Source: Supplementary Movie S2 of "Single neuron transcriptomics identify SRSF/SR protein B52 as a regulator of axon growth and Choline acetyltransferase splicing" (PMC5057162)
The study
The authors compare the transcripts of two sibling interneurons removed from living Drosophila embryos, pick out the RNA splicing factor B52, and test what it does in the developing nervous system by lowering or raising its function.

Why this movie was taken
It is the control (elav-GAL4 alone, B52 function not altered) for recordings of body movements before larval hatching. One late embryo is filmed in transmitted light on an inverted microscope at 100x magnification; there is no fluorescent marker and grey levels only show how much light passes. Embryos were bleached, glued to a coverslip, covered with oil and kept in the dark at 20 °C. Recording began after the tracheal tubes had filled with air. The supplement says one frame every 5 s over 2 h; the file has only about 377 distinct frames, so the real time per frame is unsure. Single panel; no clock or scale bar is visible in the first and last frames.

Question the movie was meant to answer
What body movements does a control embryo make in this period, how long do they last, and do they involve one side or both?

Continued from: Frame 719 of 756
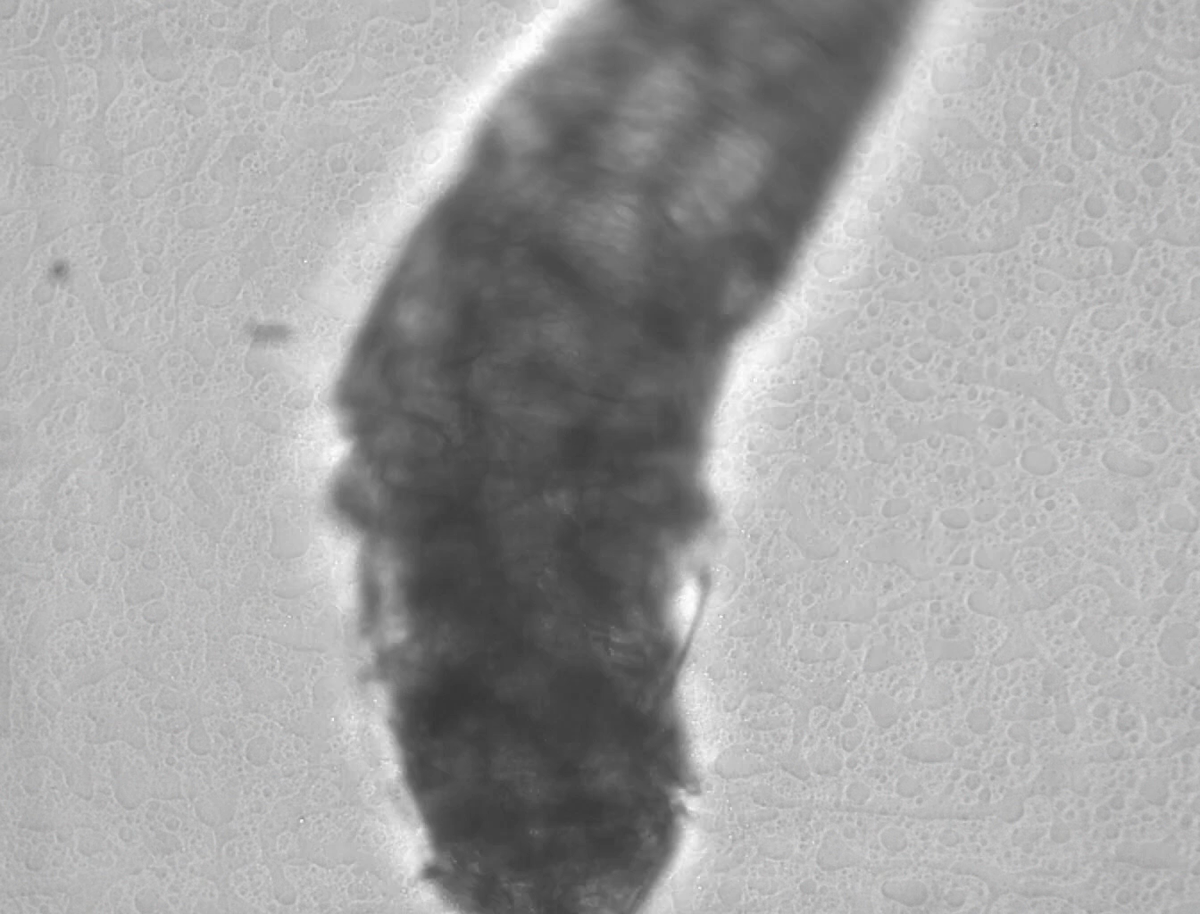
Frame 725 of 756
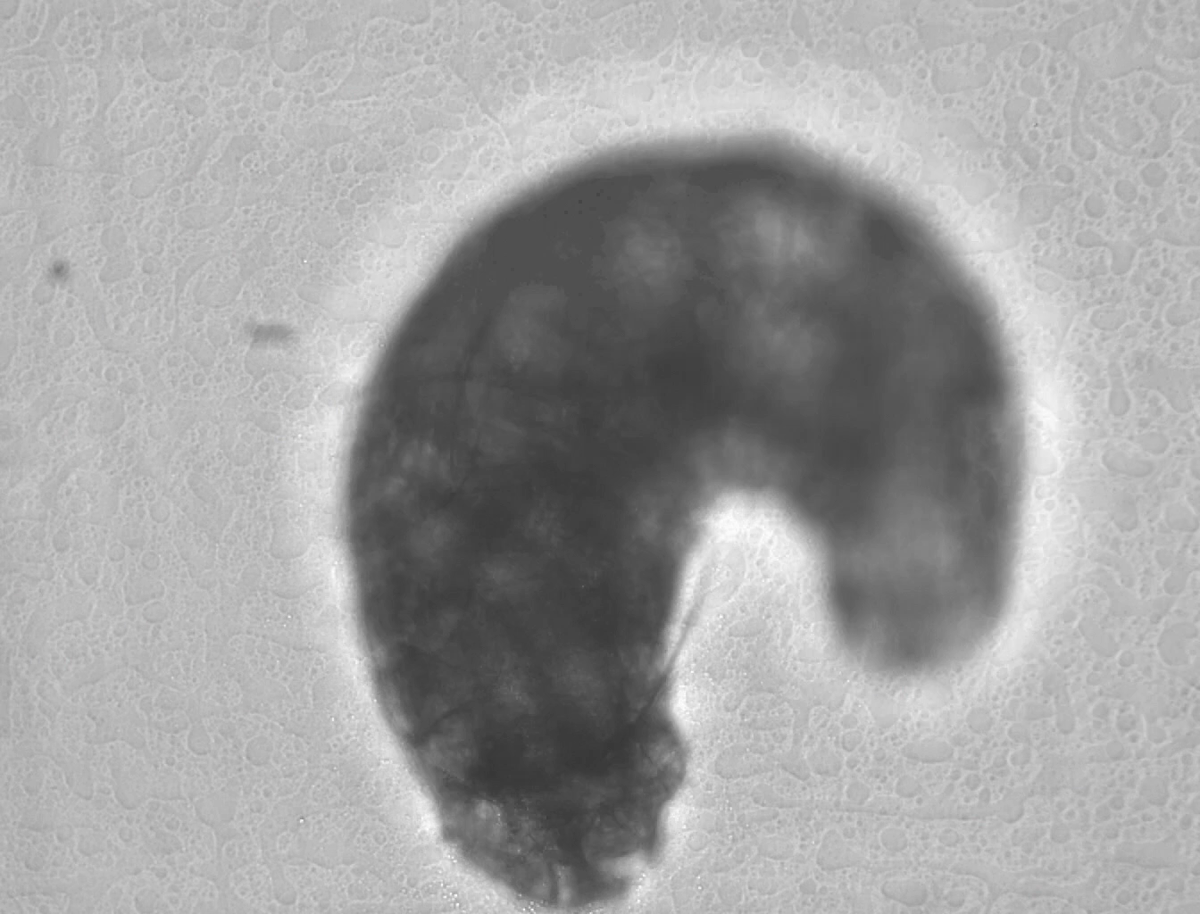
The larva turns its reach into its deepest one-sided bend so far, curling through nearly a half-turn until its front points back toward its rear. It first stays extended, then swings almost to a right angle while still long enough to leave the field, and in the next recorded step draws in and hooks round. The curve now runs through the mid-trunk, so longitudinal muscles of several segments on the inner side probably contract together while the outer side stretches. The blurred head has probably lifted out of focus.

Meanwhile the rear end, until now beyond the field, moves forward into view inside a pale, wrinkled pocket, and the slack strand persists along the inner flank. The pocket looks like vitelline membrane emptied as the body pulls out, which favours wrinkling membrane over folded cuticle. The forward shift means the rear is less firmly anchored than I suggested: the larva probably drags the loosened membrane along, and may be bending to shed it.

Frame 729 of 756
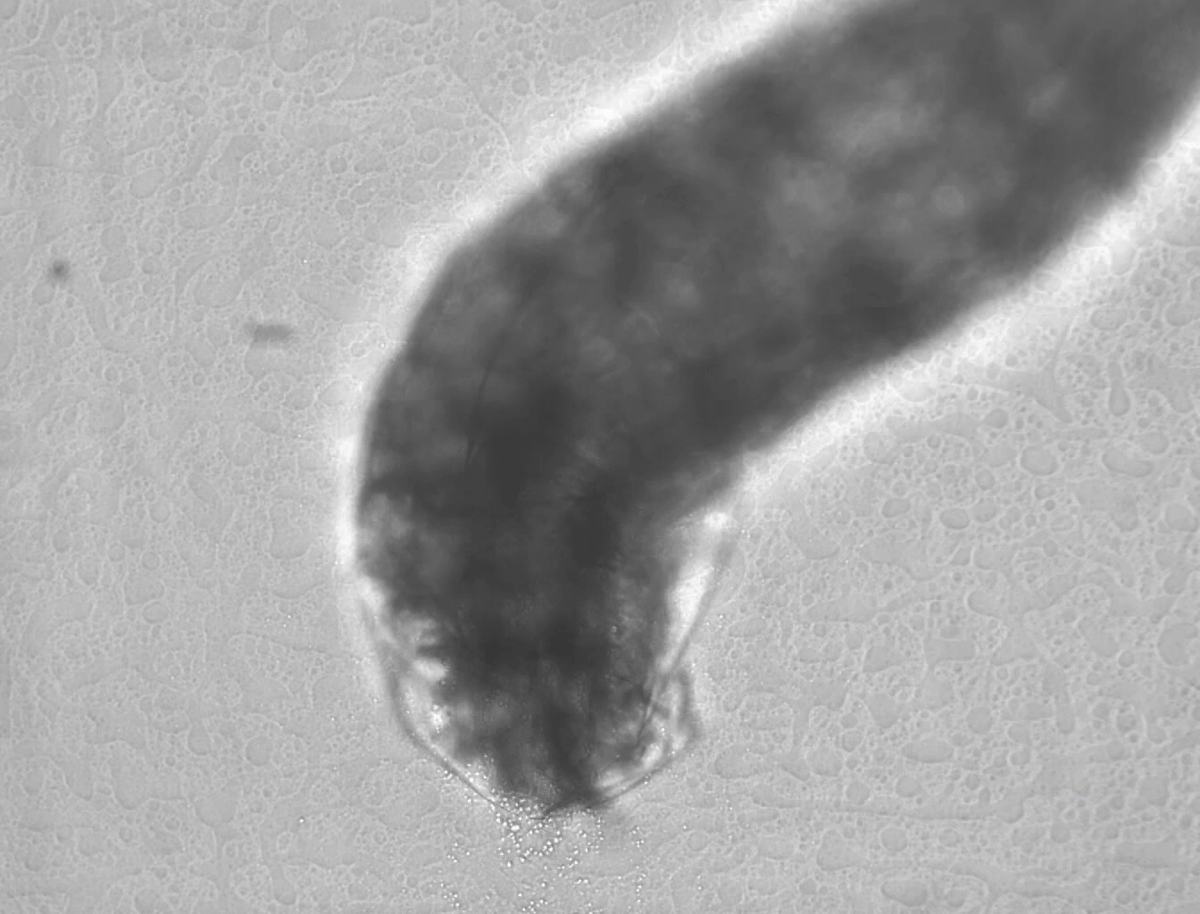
The larva uncurls from its half-turn into another long reach while its rear is drawn forward, still inside the membrane. The hook first opens only slightly, with the head shorter, rounder and sharper, so it has probably tilted back toward the focal plane. Then, in one recorded step, the front swings out and stretches beyond the field, still slanting to the side of the bend. Inner-side longitudinal muscles have probably relaxed, while more balanced contraction at the rear drives fluid forward.

A thin sheet now stands off both rear flanks across clear gaps and converges on the tail tip, as expected of loosened vitelline membrane. Within it the body's own edge is narrow and serrated, fitting folded cuticle over shortened rear segments. The earlier choice between membrane wrinkling and rear contraction was therefore too strict: both probably occur. Small droplets lie behind the advancing tail, perhaps fluid squeezed from the sheath or disturbed oil. The larva has not yet shed the membrane.

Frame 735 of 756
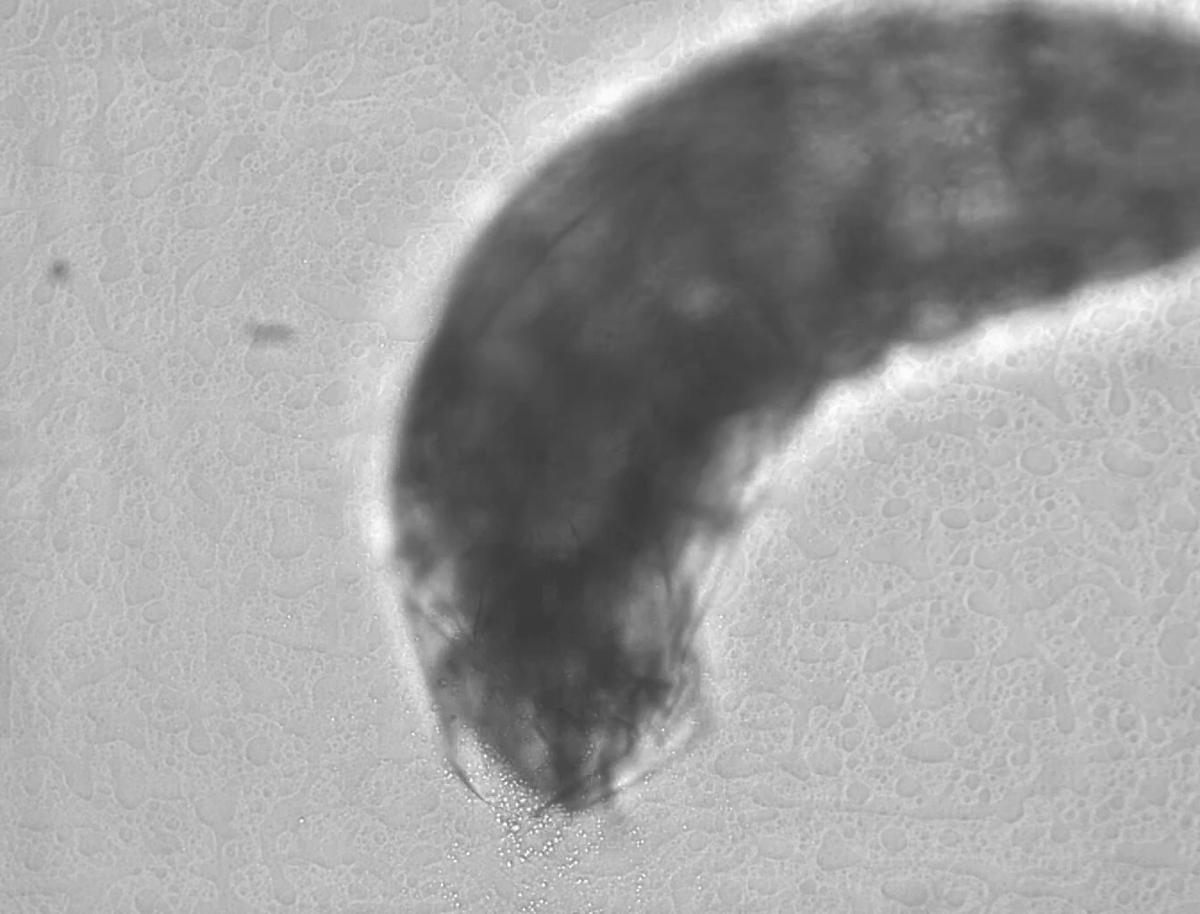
The larva keeps bending and reaching toward the same side, and its rear cycles between filling and pulling away from the membrane, but the tail does not come free. It first curls deeply, with the front trunk sweeping round toward the rear, so longitudinal muscles on the inner side probably shorten across several segments. By the next recorded moment the bend has opened and the rear has swelled, nearly filling its sheath. Fluid and gut contents have probably moved back as the rear segments relaxed.

The rear then narrows to a dark wedge inside pale, wrinkled membrane, while the trunk arches again and its inner flank becomes scalloped, as cuticle does when compressed. Rear contraction probably drives volume forward, though the head is beyond the field, so its extension cannot be checked.

The tail tip stays almost where it was, among the droplets, so the forward drag noted earlier has stalled. The tail is probably still caught in the membrane, or the membrane is stuck to the coverslip glue. Bends to one side here mean asymmetric drive, while the rear narrows on both flanks.

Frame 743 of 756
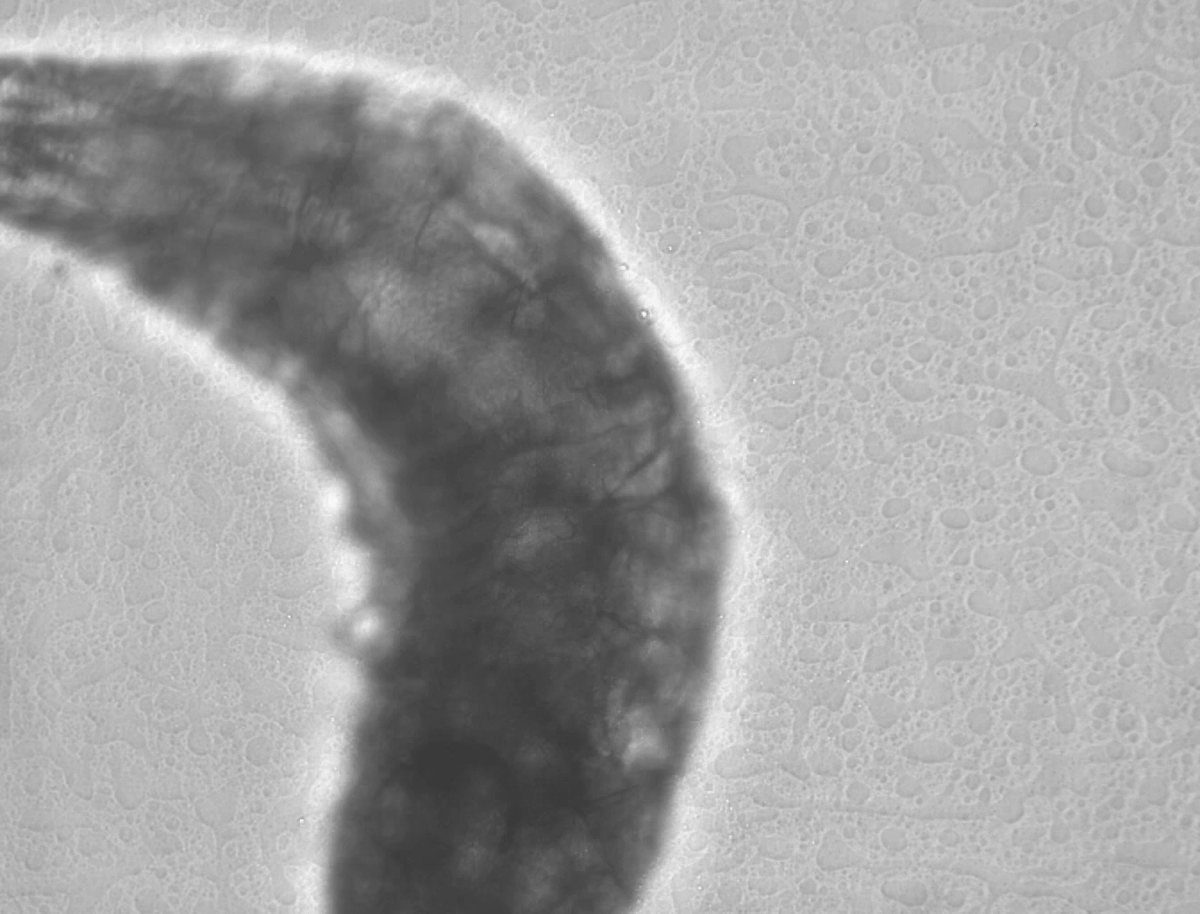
The larva backs up, straightens, and then makes a deep bend to the side opposite its last series. The bend opens gradually as inner-side longitudinal muscles probably relax, and the tail pushes rearward over the droplets, its sheath bunching into folds. In the next recorded step the front has shortened into a blunt column, its blurred tip probably tilted out of focus, and the tail has left the field. Marks on the coverslip stay put, so the body itself moved. My suggestion that the tail or membrane was firmly stuck is therefore weakened: the restraint gives, at least backward.

The front then swings out of the field. The inner flank buckles while the outer stays taut, with fine oblique lines, perhaps tracheae or folds, beneath it, as expected from asymmetric contraction across several segments. The preceding retraction was nearly symmetric, favouring bilateral drive. The reversal argues against a fixed turning bias. Whether the tail has shed its membrane cannot be seen.

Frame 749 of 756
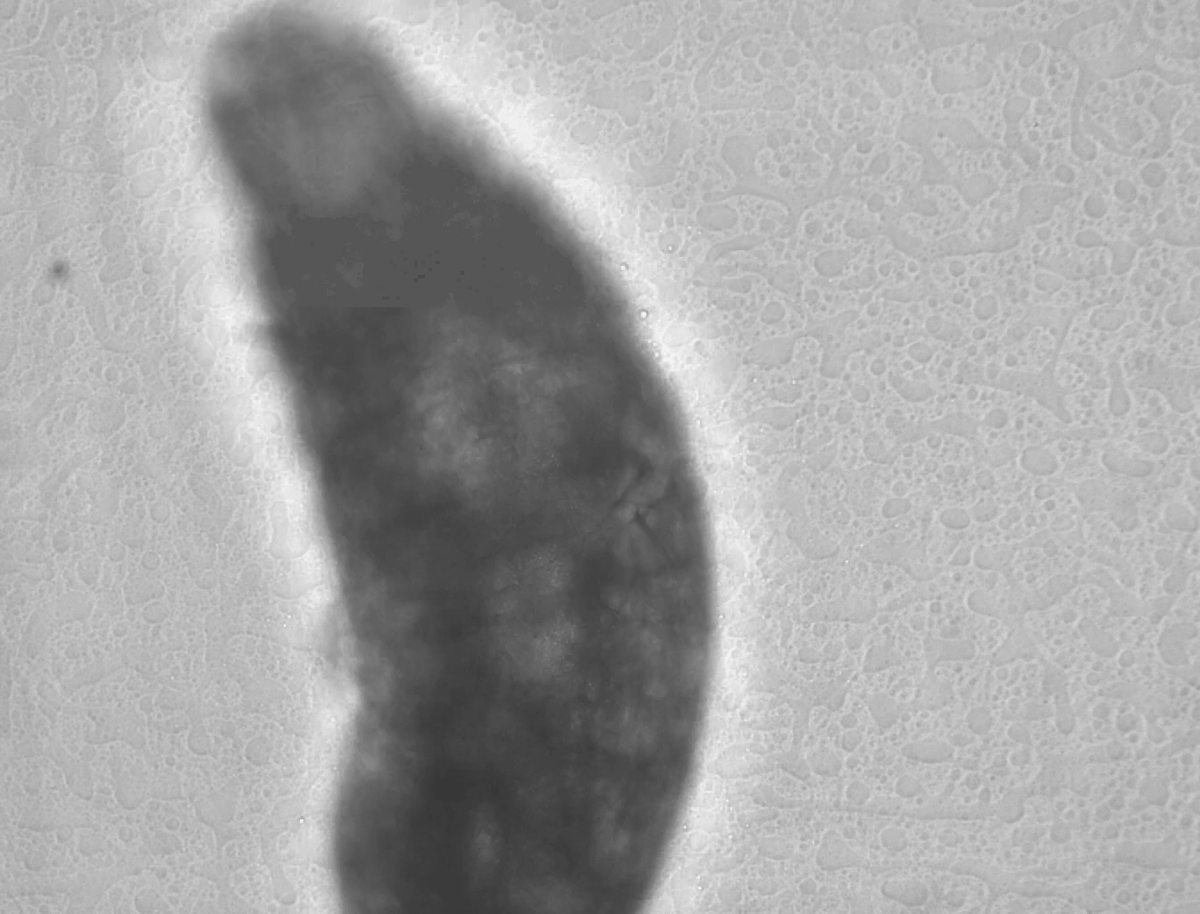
The larva swings from its deep bend into a long reach toward the opposite side, retracts, and then begins a gentler bend back to the first side. The reversal takes one recorded step, so the shortened longitudinal muscles of the inner side probably relax as those opposite contract, while squeezing at the rear drives fluid into the extending front.

During the reach, the rear narrows to a dark core flanked on both sides by pale, crumpled folds. This partly answers the question left open earlier: the rear is probably still in loosened membrane, although the tail tip is hidden and folded cuticle could contribute.

The trunk then refills and shortens into a blunt column, with transverse lines and scalloping along both flanks, which favours bilateral contraction. The blurred head has probably tilted out of focus. In the new bend the outer flank becomes smooth while the inner side keeps a notch, perhaps the membrane rim or a flexion fold, so drive is again probably asymmetric. Hatching still appears incomplete.

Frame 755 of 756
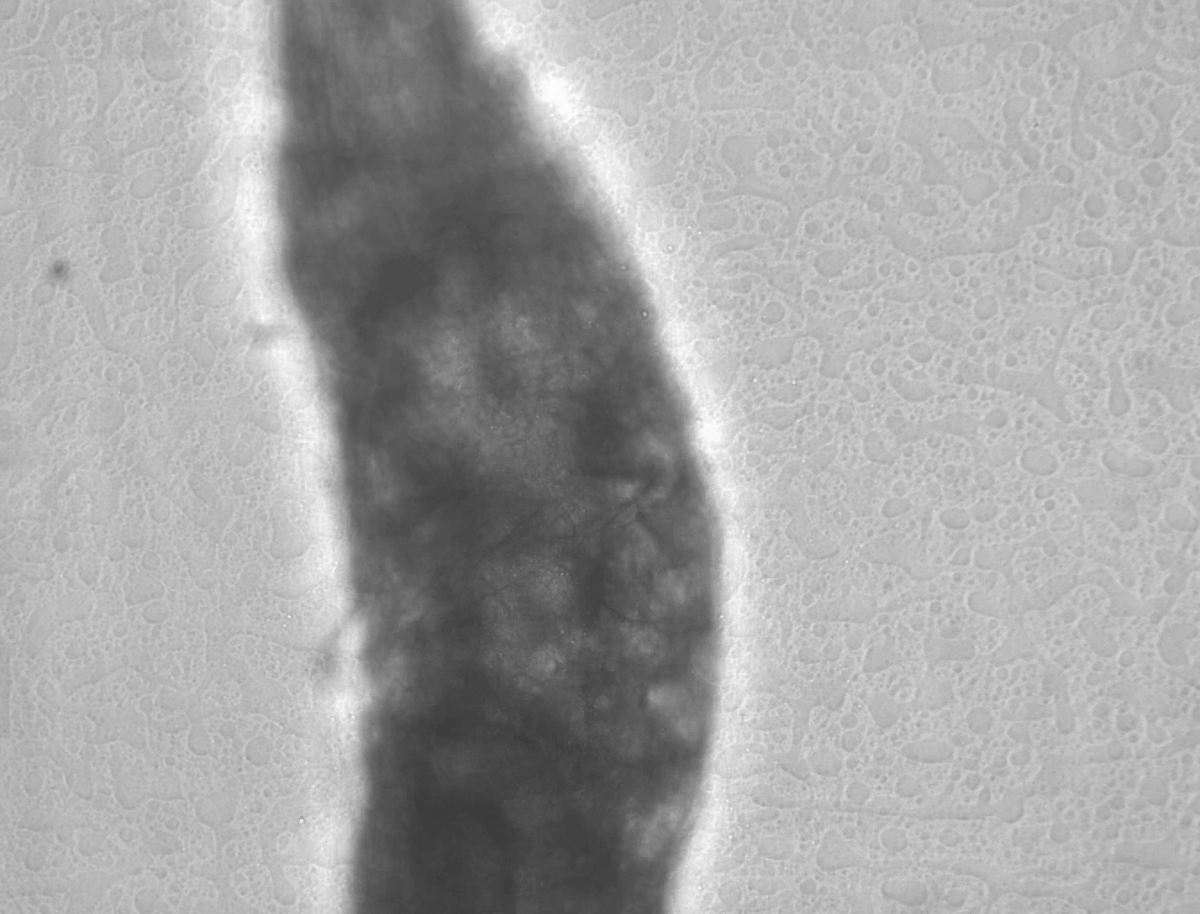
The larva turns its gentle bend into one more forward reach and then nearly holds it to the end of the movie. In the first recorded step the blunt head leaves the field and the front trunk becomes a narrower column with faint lengthwise streaks, as expected of stretched cuticle. It then swings slightly toward the body axis, so inner-side longitudinal muscles probably relax a little and left and right tone becomes more even.

The fine branches along the outer flank barely move and the mid-trunk keeps its width, so the extension is mainly anterior. Unlike in earlier reaches, no crumpling appears along the visible rear flanks; volume may come from segments outside the field. At the inner-side notch a small pale flap briefly opens, then narrows while staying in place, favouring a membrane remnant over a flexion fold.

With the tail hidden, completed hatching is not shown. This control ends with both near-symmetric reaches and bends to either side, but the uncertain frame time leaves their durations unmeasured.

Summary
Left and right body-wall muscles, driven by motor circuits in the nerve cord, act on a fluid-filled body. Shortening one region raises pressure and extends or widens another, while one-sided shortening bends the body. Inside the shell, the larva alternated rest with brief movements and made long bouts at 231–273 and 427–479; a third began at 623 and led into hatching. In several movements contraction ran from rear to front on both sides (49–53, 237–241, 283–287). Strong shortenings at 75, 287 and 531 lasted one recorded frame and recovered quickly; after 573 the head stayed set back through 609. The tip lost its nub by 647, and the head surged out at 665 and 685 with rear-to-front contractions. From 695 to 755 the larva reached, retracted and bent to both sides, including a near half-turn at 725, while its rear remained in what is probably loosened membrane. Complete hatching was not seen. Hatching occupies roughly the last seventh of the file. If distinct frames are 5 s apart, the movie spans about 31 min; if they cover 2 h, they are about 19 s apart.

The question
Largely answered for sidedness, less for duration. Trunk contractions before shell opening are mainly two-sided and several travel headward: pale flank gaps usually appear on both sides, and strong shortenings widen both flanks. A few gaps are unequal or one-sided (325, 467, 475), where roll is possible. In the B52-depleted movie of the same paper, by contrast, gaps repeatedly travel along one flank alone. Asymmetry here is clearest in head turns, which alternate sides at 433–461 and during emergence (661–691), and in large bends to either side after release (703–749). Muscle activity itself is inferred from shape.

Most brief movements last one to three recorded frames; the two enclosed long bouts last 22 and 27 (about 2 min at 5 s, 7–9 min at 19 s). A wave crosses the visible trunk in about two steps, 10 s or 38 s. Early embryonic waves were reported at about 10 s, becoming faster later (PMC3631234), so 5 s is more plausible but not proved.

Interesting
The three long bouts start at 231, 427 and 623, equal spacings of about 98 distinct frames (8 min at 5 s, half an hour at 19 s). Rhythmic bursts are known before hatching (PMC11175612). Two intervals cannot establish a rhythm, but a slow central oscillator may set when hatching is attempted. Film many embryos for hours and test whether hatching always falls within a bout.

The trunk works mainly symmetrically while the head turns to alternate sides, even inside the shell. In larvae, thoracic networks generate turns and symmetric output generates crawls (PMC4446794), so the same division may operate before hatching. The contrast is clear, the circuit explanation is a guess. Image calcium in left and right motor neurons while silencing thoracic or abdominal circuits.

Rear-to-front contractions accompany both surges through the opening, and later the tail seems to stay sheathed while the rear cycles between a narrow core and a full shape (695–749). Rear contraction may pump fluid forward and help peel the membrane. I am fairly confident of the cycling, less of its function. Label the membrane and muscles, then loosen the membrane or omit the glue.

